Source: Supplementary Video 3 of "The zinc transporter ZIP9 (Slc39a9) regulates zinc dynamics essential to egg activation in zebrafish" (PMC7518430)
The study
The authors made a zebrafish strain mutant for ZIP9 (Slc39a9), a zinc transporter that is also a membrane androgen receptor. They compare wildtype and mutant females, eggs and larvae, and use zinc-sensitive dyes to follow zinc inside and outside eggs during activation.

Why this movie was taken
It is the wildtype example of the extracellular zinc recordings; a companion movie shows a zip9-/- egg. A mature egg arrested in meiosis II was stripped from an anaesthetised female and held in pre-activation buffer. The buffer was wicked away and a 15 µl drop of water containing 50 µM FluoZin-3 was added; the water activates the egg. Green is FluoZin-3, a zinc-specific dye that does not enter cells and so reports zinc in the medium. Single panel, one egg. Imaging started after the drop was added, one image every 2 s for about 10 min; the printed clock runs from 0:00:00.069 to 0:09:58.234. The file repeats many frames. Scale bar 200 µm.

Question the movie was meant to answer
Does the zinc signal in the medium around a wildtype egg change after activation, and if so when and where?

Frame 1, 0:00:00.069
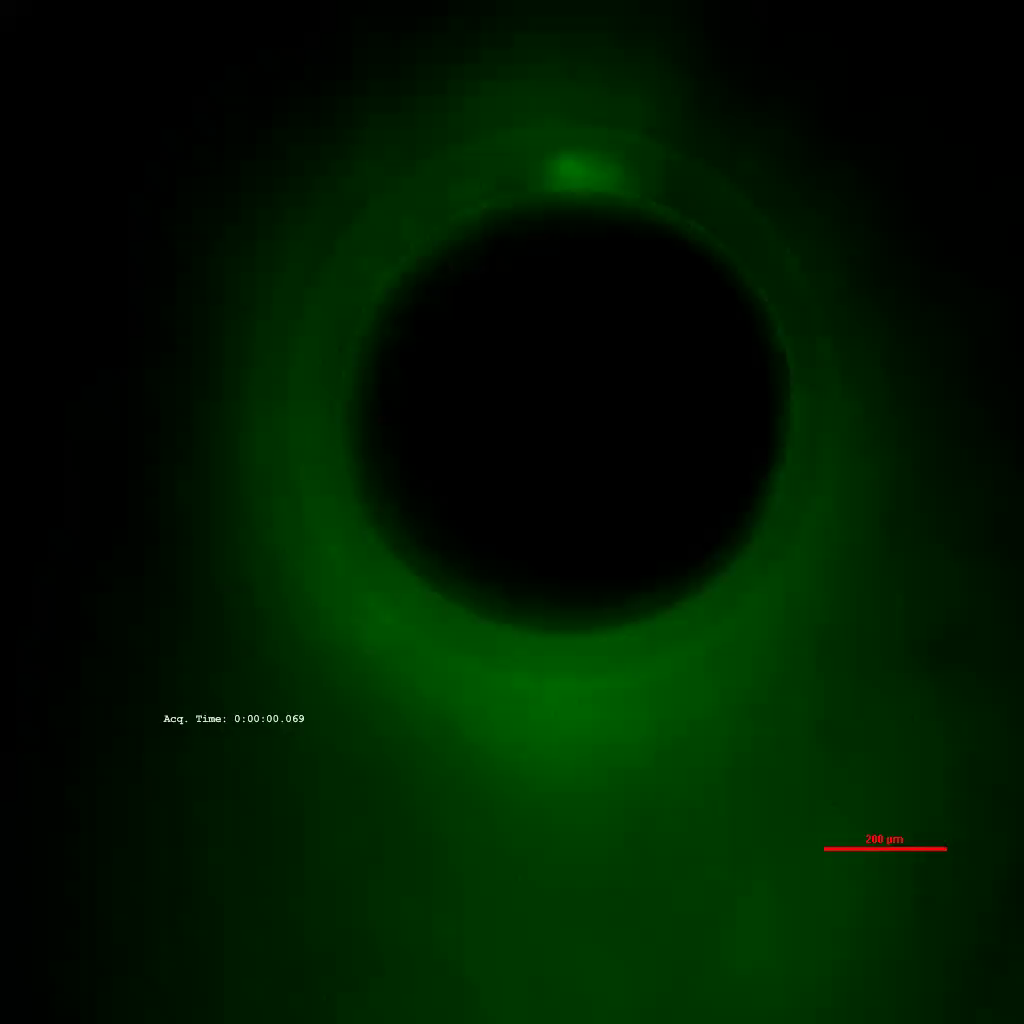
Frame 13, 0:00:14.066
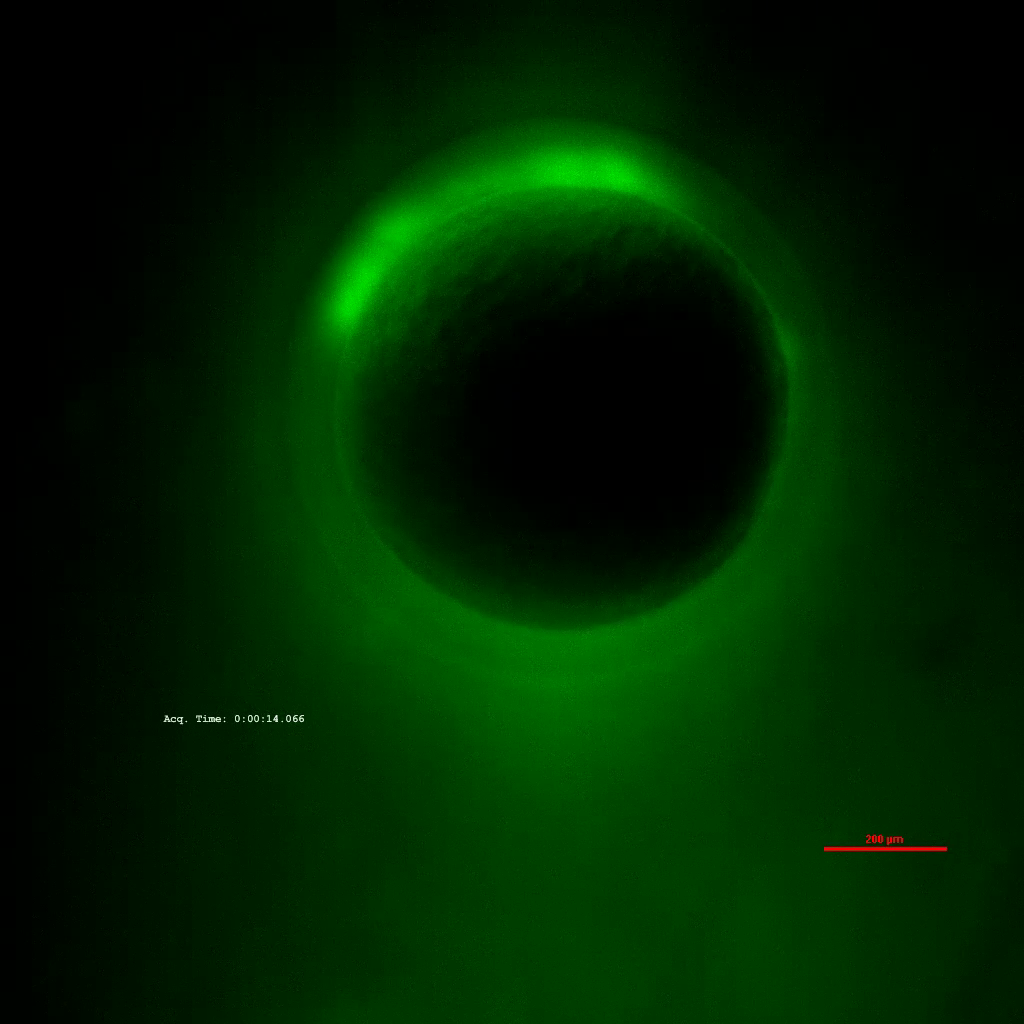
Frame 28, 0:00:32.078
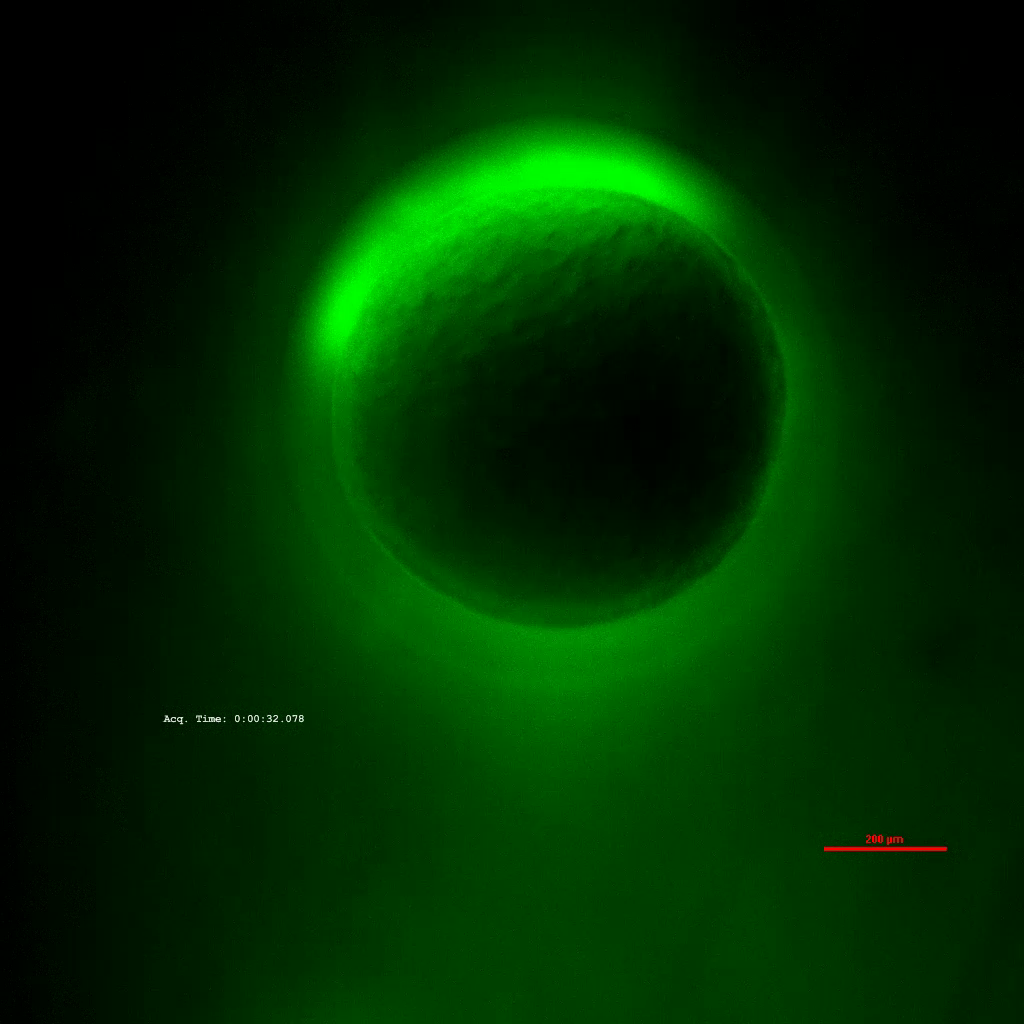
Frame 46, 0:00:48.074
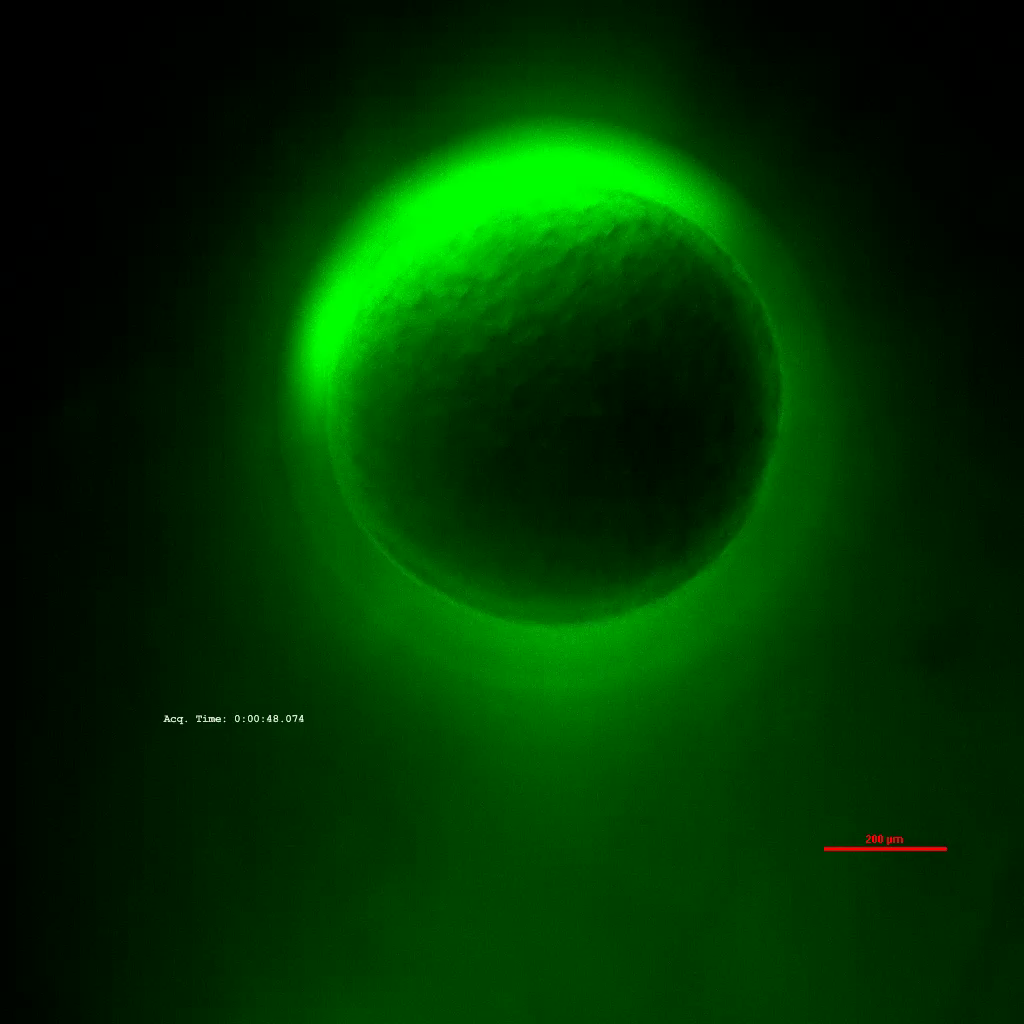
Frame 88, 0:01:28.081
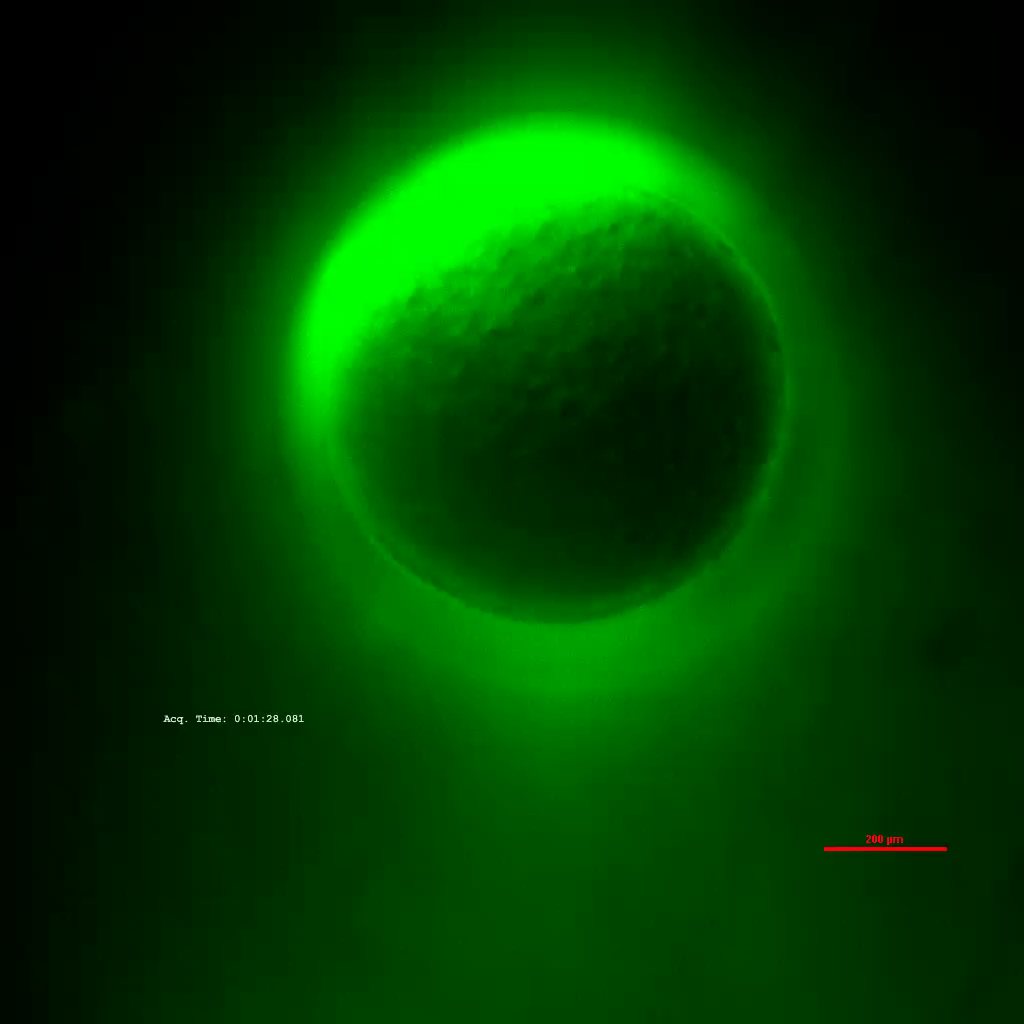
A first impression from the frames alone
The chorion may already have lifted once before recording, so the zinc cap could be the tail of an activation already under way. A faint outline lies about 100 µm outside the egg in the first frame and does not measurably move until about 1:30. It then becomes the distinct, widening chorion. In unactivated zebrafish eggs the chorion lies close to the egg, so a gap this wide would suggest an early lift, then a pause, then slow lifting. If so, most of the cortex may have responded before 0:00. The 'local' release would then be the last or slowest region, not the place where activation began, which would also explain why no wave is seen. The blurred first frame leaves the outline's identity uncertain.

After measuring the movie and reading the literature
Egg shell already standing off before filming
In one wildtype zebrafish egg the shell already stands about 85 µm off the egg in the first image and stays still for about a minute before rising, so time zero may not be the start of activation; whether the zinc patch is the start or the end of the response cannot be told from this film.

When a zebrafish egg meets water its cortical granules empty and the chorion rises off the egg. The first reader saw a faint outline far from the egg in frame 1 and asked whether the zinc cap might be the end of an activation begun earlier.

What cannot be tested comes first. No image precedes the water, the delay between drop and frame 1 is not given, and nothing labels granules. The cause of the gap is therefore open.

What is seen is one egg with its chorion well off the surface at printed time zero. The egg is 715 µm across and the outline 884 µm, a gap of about 85 µm. A ridge is found in 12 of 12 sectors, though 5 are weak, and a free scan finds the same circle in 5 of 5 early frames. It stays at 880-888 µm for 60 s, reaches 897 µm at 88 s and 1100 µm at 598 s. Since it passes continuously into the obvious chorion and the early zinc lies inside it, it is almost surely the chorion.

Is this usual? A complete early ring appears in 1 of 5 movies. Against uniqueness, the mutant egg in Movie 4 has a narrower gap on one side, in 4 of 12 sectors. Movie 5 shows none by inference, since its later outer ring matches the starting egg radius on the side measured. Movies 1 and 2 cannot decide. A wildtype still at 0:18 has no wide gap. A late start, partial activation in handling and a loose chorion all remain possible.

Is the cap the tail of the response? Not shown. In Movie 5, the only other wildtype movie with the onset on film, the cap comes first, and the authors place such signals near the animal pole. But that is another egg, and zinc is already present at 0:00 here. Away from the cap the egg edge brightens by almost the same factor everywhere (1.40-1.47 at 14 s). Weak release all round, scattered light and dye entry could each give that, so it supports neither side.

The paper prints the frame as '0 min' in Fig. 5C and normalises to that time, without comment in the passages read. Published work describes rapid lifting within minutes of dilution (PMC7055395). What is left is a caution: this egg's baseline may be late. A recording started in buffer with a labelled chorion would decide it.

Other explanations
1) Glow or optical ring, about 0.07. For: compressed early frames, 5 of 12 sectors with z below 3. Against: fixed radius, continuity, zinc inside it.
2) Late start of recording, first part of the lift unseen, about 0.35. For: zinc already at 0:00, delay unstated. Against: Movie 5 chorion is still fitted to the egg after zinc onset; a halt of 60 s is not explained.
3) Early partial activation in handling, with zinc lost before dye, about 0.3. For: gap, halt, second rise. Against: no baseline; BSA-Hank's is reported to hold eggs inactivated.
4) Naturally loose chorion, no earlier lift, about 0.28. For: no movement for 60 s; partial early gap in Movie 4. Against: 884 µm is large beside a 715 µm egg.
5) Cap as tail, 0.15-0.2, compatible with 2 or 3. For: zinc already present at 0:00. Against: Movie 5. The far side does not decide: it brightens by nearly the same factor in all nine 20° bins (1.12-1.19 at 6 s, 1.40-1.47 at 14 s), more at the egg edge than in the gap or outside at 14 s. This could be weak release all round, scattered cap light, or dye reaching the gap.

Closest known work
PMC7518430 (opened, passages): same egg and the local start of zinc; no early chorion gap reported.
PMC7055395 (opened, passages) is the nearest on chorion timing: WT eggs imaged within 15 s of dilution lift rapidly within a few minutes, area about doubling. Same process; no early gap with a halt in the passages read.
PMC12173237 (opened, passages): BSA-Hank's keeps eggs inactivated; lifting can be partial under inhibitors or in mutants; no halt and restart found.
PMC7423145 (opened, passages): zebrafish eggs release zinc on hydration, 6 of 7; zinc and envelope lifting in step in Xenopus.
PMC8446563 (opened, passages): review, no equivalent.
PMC12071386 (not opened, abstract): spontaneous activation in frog eggs.
Left as new: only that this one representative egg has a chorion well off the egg at printed time zero, still for 60 s.

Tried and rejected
Free ridge tracking gave a false start at 816 µm. My first draft said 0 of 4 movies shared the gap; the same sector measure then found a partial one in Movie 4, so this was narrowed. My first draft also used the brightening far from the cap as evidence that the far cortex was not spent, and the lack of excess light in the frame-1 gap as evidence of no earlier release; the uniform ratios and possible slow dye entry or washout make both inconclusive, and I withdraw them. Literature searches for early or spontaneous lifting found no match.

